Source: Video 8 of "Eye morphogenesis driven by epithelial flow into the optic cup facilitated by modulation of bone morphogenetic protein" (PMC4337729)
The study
The authors film living zebrafish embryos as the bi-layered optic vesicle becomes the optic cup. They ask where the cells of the neuroretina come from, how they move, and whether BMP signalling affects this. Some embryos express extra BMP4 throughout the eye (rx2::BMP4).

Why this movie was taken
It is the control for Video 9, which shows an rx2::BMP4 embryo in the same view. Here the embryo carries only rx2::GFPcaax, with no added BMP4. Green is membrane-bound GFP driven by the rx2 promoter, so it outlines retinal stem and progenitor cells. The embryo is anaesthetised, embedded in agarose and seen from the side (lateral view). There is a single panel; the movie appears to show one optical section from a 4D recording, but its depth is not stated. Imaging starts at 20 hours post fertilisation (hpf), one frame every 10 min, 97 frames, so about 16 h. There is no printed clock or scale bar, and the nasal and temporal sides are not labelled.

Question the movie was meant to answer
How do the shape and arrangement of the labelled retinal epithelium change over time in a control eye seen from the side?

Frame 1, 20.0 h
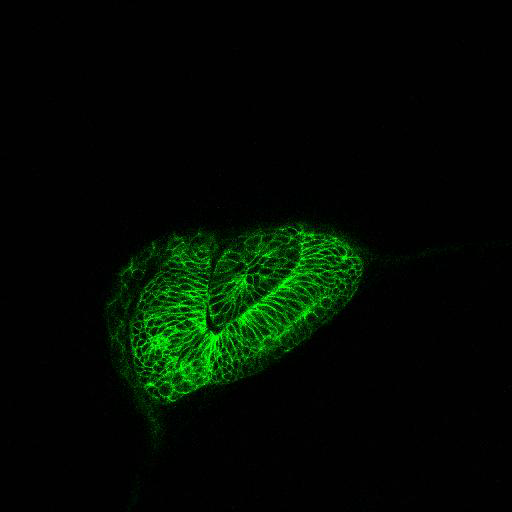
The eye is partway through turning a two-layered optic vesicle into a cup. The lens-facing layer is a pseudostratified neuroepithelium, with basal ends against the lens and apical ends toward the lens-averted layer. From other work in zebrafish, many cells that begin in the lens-averted layer move around the rim into the neuroretina, while the remainder flatten into pigment epithelium (PMC6395882). Basal constriction helps bend the sheet. GFPcaax lets us follow this by tracing cell outlines, and this control shows the normal course against which extra BMP4 can be judged.

At 20 h, cup formation has begun. Slender neuroretinal cells line two limbs that meet at a sharp bend, where their membranes converge in a fan, consistent with narrowed basal ends, although a fold cut obliquely would look similar. The central mass, its cells arranged like a rosette and its outer side lying directly at the embryo's surface, is probably the forming lens; its membrane signal suggests that the reporter is not strictly retinal. Outside one limb, a bright seam separates the columnar cells from a fainter layer of small polygonal cells, probably lens-averted epithelium, so cells may still be available to enter the cup. The thin, dim sheet across a dark gap from the other limb is probably not retina: it continues beyond the eye as the embryo's outer boundary, as surface ectoderm would, with mesenchyme in the gap. The rounder profiles near the outer edges of the retina could be cells cut obliquely or rounded for division; a single section cannot distinguish these.

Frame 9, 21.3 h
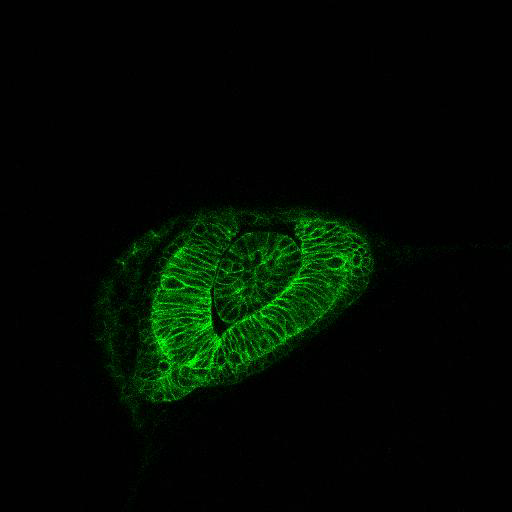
The neuroretina is settling into a more orderly columnar epithelium around a rounding lens. In the limb that earlier showed a broad band of round profiles, slender cells now run from the lens side to a smooth, bright apical boundary. Along the other limb, the lens-averted layer outside the seam thins toward the bend, from small polygonal cells at 20.5-20.8 h to a narrow dim band by 21.3 h, while such cells remain around the outer curve farther from the bend. Cells moving toward the rim or flattening into pigment epithelium would both thin it; the eye shifting through the optical plane could too, and the frames do not show rim entry.

Large rounded cells appear near the bend and along the apical sides of both limbs, with different ones conspicuous from frame to frame; one at 21.3 h tapers toward the lens side. That favours apical mitotic rounding for at least some of the round profiles noted earlier, though no division is resolved.

The lens loses its elongated rosette and gains a smooth, near-circular outline. Dark space widens at the bend and, by 21.3 h, opens on the opposite side between the lens and the dim sheet above it. The lens is probably compacting and separating from the surface ectoderm, which in zebrafish is complete by about 24-26 hpf (PMC1183199); a change of section could exaggerate the gaps.

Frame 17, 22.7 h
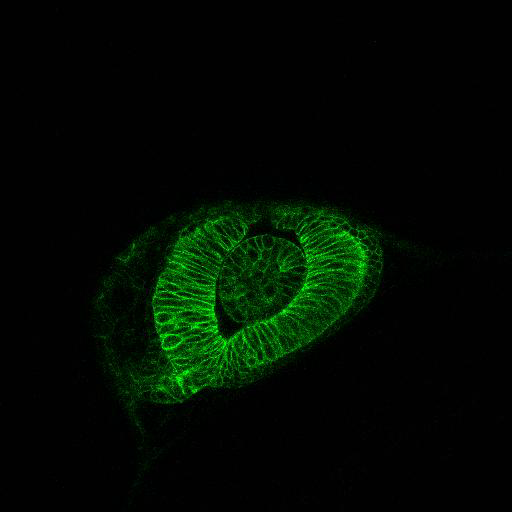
The neuroretina is extending its orderly columnar architecture around more of the lens. In the limb backed by lens-averted cells, the clustered round profiles give way by about 22.0 h to long cells ending at a bright, curved apical seam. The outer layer continues to thin from the bend end: by 22.7 h it is barely visible along that stretch, while small polygonal cells still lie outside the seam around the outer curve toward the rim. That order fits lens-averted cells moving toward the rim, but they may also be flattening in place or leaving the section, and no cell can be followed around the edge. The two limb ends also curve closer together across the gap opposite the bend, which the dim surface ectoderm covers; drift in depth could contribute.

Proliferation continues at the apical surface of the opposite limb: a cell is rounded at 22.2 h, smaller outlines lie nearby at 22.5 h, and another tapering rounded cell appears at 22.7 h. Division is likely but unresolved.

The lens becomes rounder and its interior dimmer and less ordered, while radial cells persist at its margin facing the gap. This may be early lens reorganisation, or a changed section.

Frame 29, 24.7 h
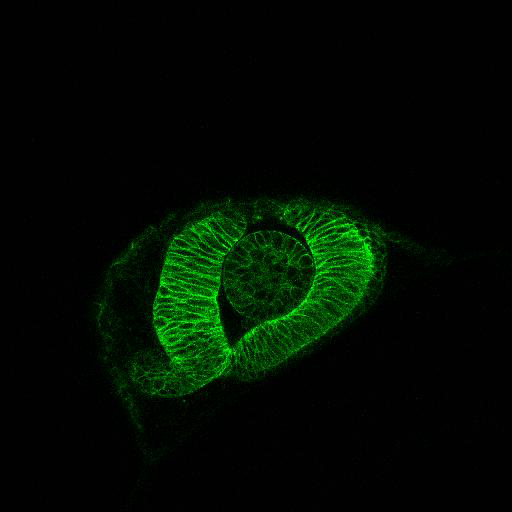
The bend in the neuroretina is resolving into two opposed epithelial margins, probably the forming optic fissure. At 22.7-23.0 h its cells still fan across as one sheet. By 23.7 h a membrane seam runs outward from the apex, and by 24.7 h a notch separates two rounded lobes that nearly touch at the lens side; drift in depth could also expose the seam. One lobe curves outward into small polygonal cells, perhaps fissure-margin or optic-stalk tissue. In other zebrafish work the stalk joins the nasal side and contributes cells to the nasal margin (PMC6395882), so this lobe may be nasal.

Apical rounding continues, and now a division can be made out: a cell that is round at 22.8 h is replaced at 23.0 h by two smaller cells side by side, with a membrane between them. Other single round cells appear at different positions along the limbs, including one in each at 24.3 h, and are mostly gone within a frame or two, as expected of brief mitoses.

The lens becomes more nearly circular, with short radial cells around much of its margin and a less ordered core, suggesting a peripheral epithelium is organising. The dark space toward the apex enlarges as the retina draws away from the lens there.

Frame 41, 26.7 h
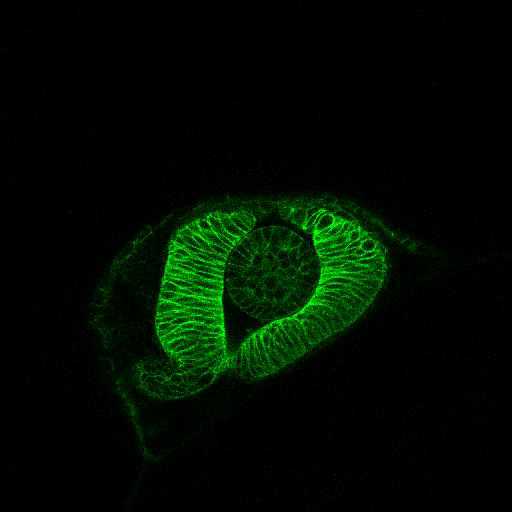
The neuroretina is consolidating as two columnar limbs, still separate at the presumed optic fissure. At 24.7 h their lens-side corners meet at a bright point. By 26.7 h only a faint patch bridges them, and the limb without the polygonal lobe ends in its own rounded edge. The margins are therefore apposed but not fused, and the opening has widened slightly, although a shift in depth could also weaken the contact.

On that same limb, the last small polygonal cells outside the apical seam become sparse by 25.0 h and are no longer distinct by about 25.7 h, leaving columnar cells at a smooth outer border. They may have entered the neuroretina, flattened into pigment epithelium, lost reporter or left the section; no cell is seen crossing the rim. Several large round cells then appear near this limb's rim, from 25.8 h, probably in mitosis.

Neuroretinal cells are dividing at the apical surface of the opposite limb. One round cell at 25.7 h becomes two adjoining cells at 25.8 h, and another at 26.2 h is replaced at 26.3 h by a pair of smaller cells along the apical border; each pair blends back into the columns within about 20 min. The lens keeps its radial peripheral cells and disordered core.

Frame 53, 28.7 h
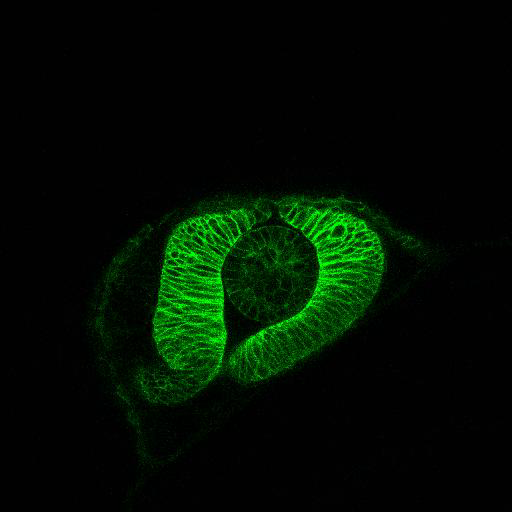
The neuroretina is narrowing the gap opposite the presumed optic fissure, so it now nearly encircles the lens. Both limb ends advance over the lens, mostly by 27.7 h, and by 28.7 h only a narrow cleft separates them. The cells here are shorter and arranged radially. Continued rim growth or inflow is plausible, but no cell is seen crossing the rim and drift in depth could contribute. The cleft is probably the mouth of the cup cut obliquely, because it lies directly under the surface ectoderm and the lens faces into it. A dorsal groove is less likely: in other zebrafish work it widens at 22-24 hpf and disappears after about 26 hpf (PMC5862500).

The fissure stays open: its margins lie close together, but the bright contact has gone and a dark slit still separates them. Closeness therefore does not mean fusion.

Rounded cells keep appearing, several in the advancing limb end at 27.0-27.7 h, one near the fissure at 28.3 h and one in the opposite limb at 28.7 h. In that limb end, one cell stays round from 27.3 to 27.7 h and is replaced at 27.8 h by a pair of smaller cells, so it has probably divided.

The lens keeps its size and radial margin. Its core membranes partly converge by 28.7 h, possibly early fibre-cell organisation, though core patterns vary between frames.

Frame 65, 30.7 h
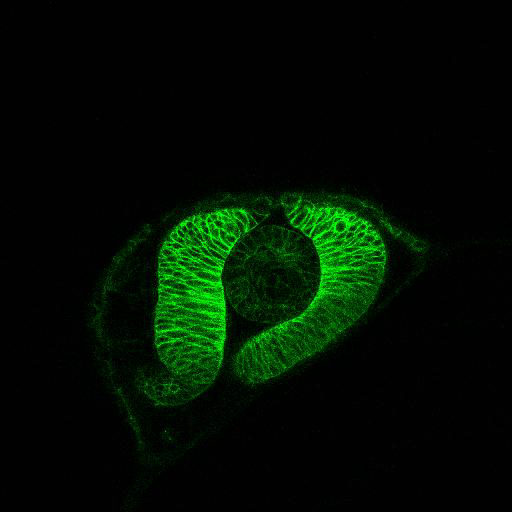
The neuroretina has largely reached its cup shape, and this interval is mostly maintenance: columnar cells still span both limbs, and the labelled epithelium covers nearly the same area of the section throughout. The limb with polygonal cells at its fissure end bulges slightly outward near the rim. The cleft opposite the presumed fissure stops closing and is somewhat wider by 30.7 h, so the advance of the limb ends has stalled or partly reversed, unless the section moved. The fissure slit also opens, to roughly twice its width at 28.7 h, with no sign of fusion. That fits other zebrafish work, in which fusion begins at about 35 hpf (PMC7215994).

Clearer change occurs in the lens. Membranes that converged toward one side of the core at 28.7-29.0 h are joined from about 29.3 h by curved outlines around a dim centre, and concentric arcs remain at 30.7 h beneath radial peripheral cells. This probably reflects primary fibre cells elongating in a circular fashion around the core, as described in zebrafish (PMC1183199).

Single cells still round up at the apical surface, including in both limbs at 29.7 h, and are gone by 30.0 h, consistent with continuing mitosis. Round profiles deeper near the rim may be obliquely cut.

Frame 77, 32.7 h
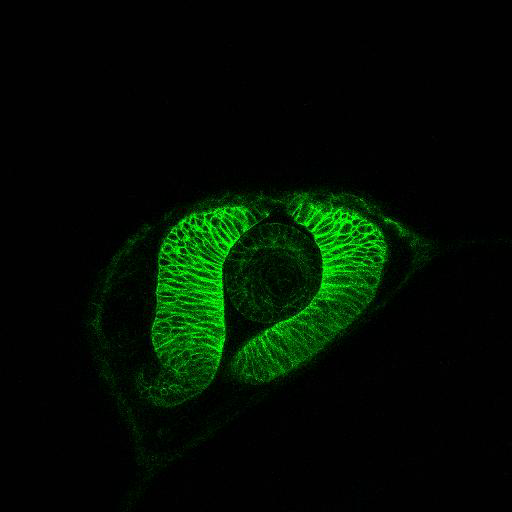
The lens is where the system is changing most. Its fibre mass is becoming a set of nested shells, with arcs around a dim centre at 30.7 h giving way to clearer near-complete rings by 32.0-32.7 h, centred off the middle of the lens. On the side facing the cleft, short radial cells now end at a continuous membrane band, which probably marks the boundary between lens epithelium and fibres. This supports the earlier reading that primary fibres are elongating and wrapping around the core, although no single fibre can be traced.

The neuroretina holds its cup shape. The cleft persists and the presumed fissure margins stay close but unfused, with slit width varying too little to show closure. Its cells are still cycling: isolated cells round up at the apical surface of one limb at 31.0 and 31.7 h, near its fissure end at 32.0 h, and in the other limb at 31.3 h. Each is inconspicuous within a frame or two, so proliferation probably continues without visibly reshaping the epithelium.

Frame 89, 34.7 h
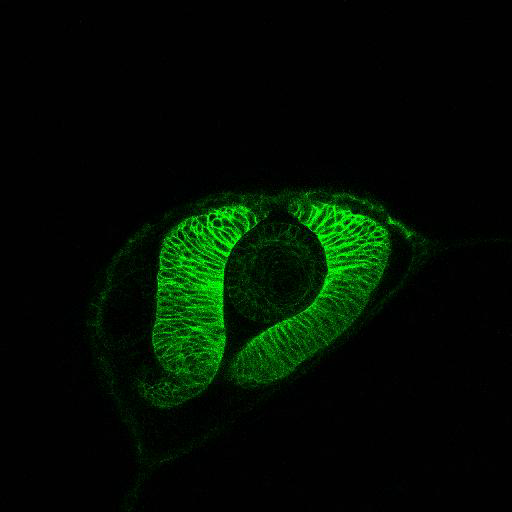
The lens keeps refining its two-part organisation while the neuroretina holds its cup shape. On the side facing the cleft, short radial lens cells stand out more clearly by 34.3-34.7 h above the curved membrane band, which supports the epithelium-fibre boundary proposed earlier. Beneath it, the broader, patchy membranes seen at 32.7 h give way to finer, fainter concentric arcs around a dim, off-centre core. Fibres are probably still elongating and packing into thin shells, although weaker reporter signal or a small change in depth could also make the lens look smoother.

The neuroretina still has its cleft opposite the presumed fissure, and the fissure margins remain close but unfused, so neither opening is closing measurably. Polygonal cells persist at one fissure end. Apical rounding continues along that same limb: a single cell rounds up at 33.3 h and is gone 10 min later, another stays round from about 34.0 to 34.5 h, and one near the fissure end is round at 34.0-34.2 h. Brief mitoses probably continue to add cells without reshaping the cup at this timescale.

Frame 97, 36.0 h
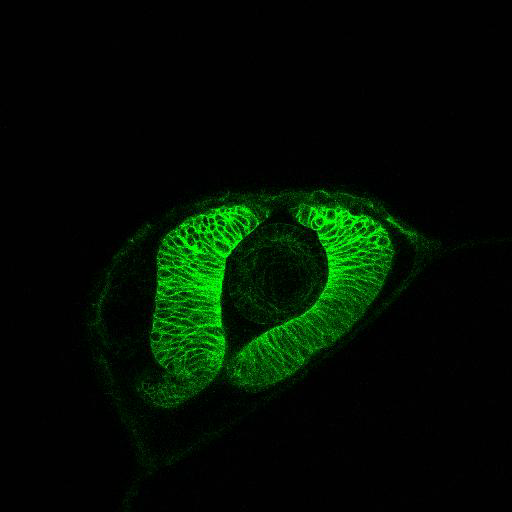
The neuroretina ends the movie as a stable cup that is not sealed, and its most visible change is near the rim. Large round cells cluster there in one limb at 34.8-35.5 h. By 36.0 h that limb holds many smaller oval outlines, and round profiles have become common in the opposite rim. Some are probably mitoses, but their number, and their position within the epithelium as well as at its apical edge, suggest that many are columnar cells cut across where the rim curves or the section shifts. The angled lens-side corners of both limbs by 36.0 h fit either rim remodelling or a shift in depth.

Clearer apical rounding occurs in the first limb at 35.3 h, with two cells at its outer border, so proliferation probably continues even though the labelled area of the section does not increase. The fissure margins come very close but remain distinguishable, and the opposite cleft persists, so fusion is not shown.

The lens keeps its epithelial margin and faint concentric fibre shells, with no clear further reorganisation.

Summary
The neuroretina is a pseudostratified epithelium whose cells span from the lens side to an apical surface, where they round up to divide. GFPcaax outlines these cells as the vesicle becomes a cup. At 20.0 h two columnar limbs meet at a sharp bend beside a rosette-like lens, with probable lens-averted cells outside one limb and surface ectoderm around the eye. The lens-averted layer thins first near the bend, then toward the rim, and is no longer distinct by about 25.7 h. By 22.7 h orderly columns flank a round lens. From about 23.7 h the bend resolves into two margins, probably the optic fissure. The limb ends advance over the lens by 27.7-28.7 h, leaving a narrow cleft, probably the obliquely cut mouth of the cup, which then widens again to about 33 h. The retina otherwise largely holds its shape until 36.0 h, with both openings unsealed. Apical rounding continues throughout, and several round cells are replaced within 10 min by pairs of smaller cells (23.0, 25.8, 26.3 and 27.8 h), so divisions are visible in outline. The lens forms a radial margin and, from about 29.3 h, concentric shells, probably elongating primary fibres. Drift in depth could exaggerate some changes.

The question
The movie answers partly. It clearly shows a control retinal epithelium changing from a sharply bent sheet with mixed cell profiles (20.0 h) into smooth columnar limbs around the lens (22.7 h), then into a nearly encircling cup with apposed but unfused fissure margins (28.7 h). That arrangement persists at 32.7 and 36.0 h, with more round profiles near the rim at the end. The movie does not show where neuroretinal cells come from. Loss of the lens-averted layer from the bend toward the rim fits movement around the rim, but no cell is followed there, and flattening into pigment epithelium would look similar. The labelled area of the section barely changes after 21.7 h, so growth is not shown either. The effect of BMP4 requires comparison with Video 9.

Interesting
1. The presumed fissure margins differ: one is blunt, while the other continues into small polygonal cells from 24.7 h to 36.0 h. In other zebrafish work optic-stalk cells help build the nasal margin (PMC6395882), so these may be stalk-connected nasal cells, late-entering cells, or an oblique cut. Confidence is low to moderate. Photoconverting them, with pax2a labelling, would show identity and fate.

2. Lens signal falls about fourfold between 20.0 and 36.0 h while the retina brightens by about a third. Early lens cells may have expressed the reporter transiently and then diluted it, although membrane thinning in fibres or depth could contribute, as could bleaching if only the retina kept replacing its GFP. The dimming is clear, its cause uncertain. In situ hybridisation for gfp transcripts and a second, ubiquitous membrane marker would separate these.

3. Round profiles gather near the rim repeatedly, at 25.8-26.8 and 27.0-27.8 h and most densely at 34.8-36.0 h. This could mark a proliferative zone where the ciliary marginal zone will form, but obliquely cut columnar cells are likely to explain many of them. Confidence is low. A nuclear marker, phospho-histone H3 staining and full 3D stacks would decide.

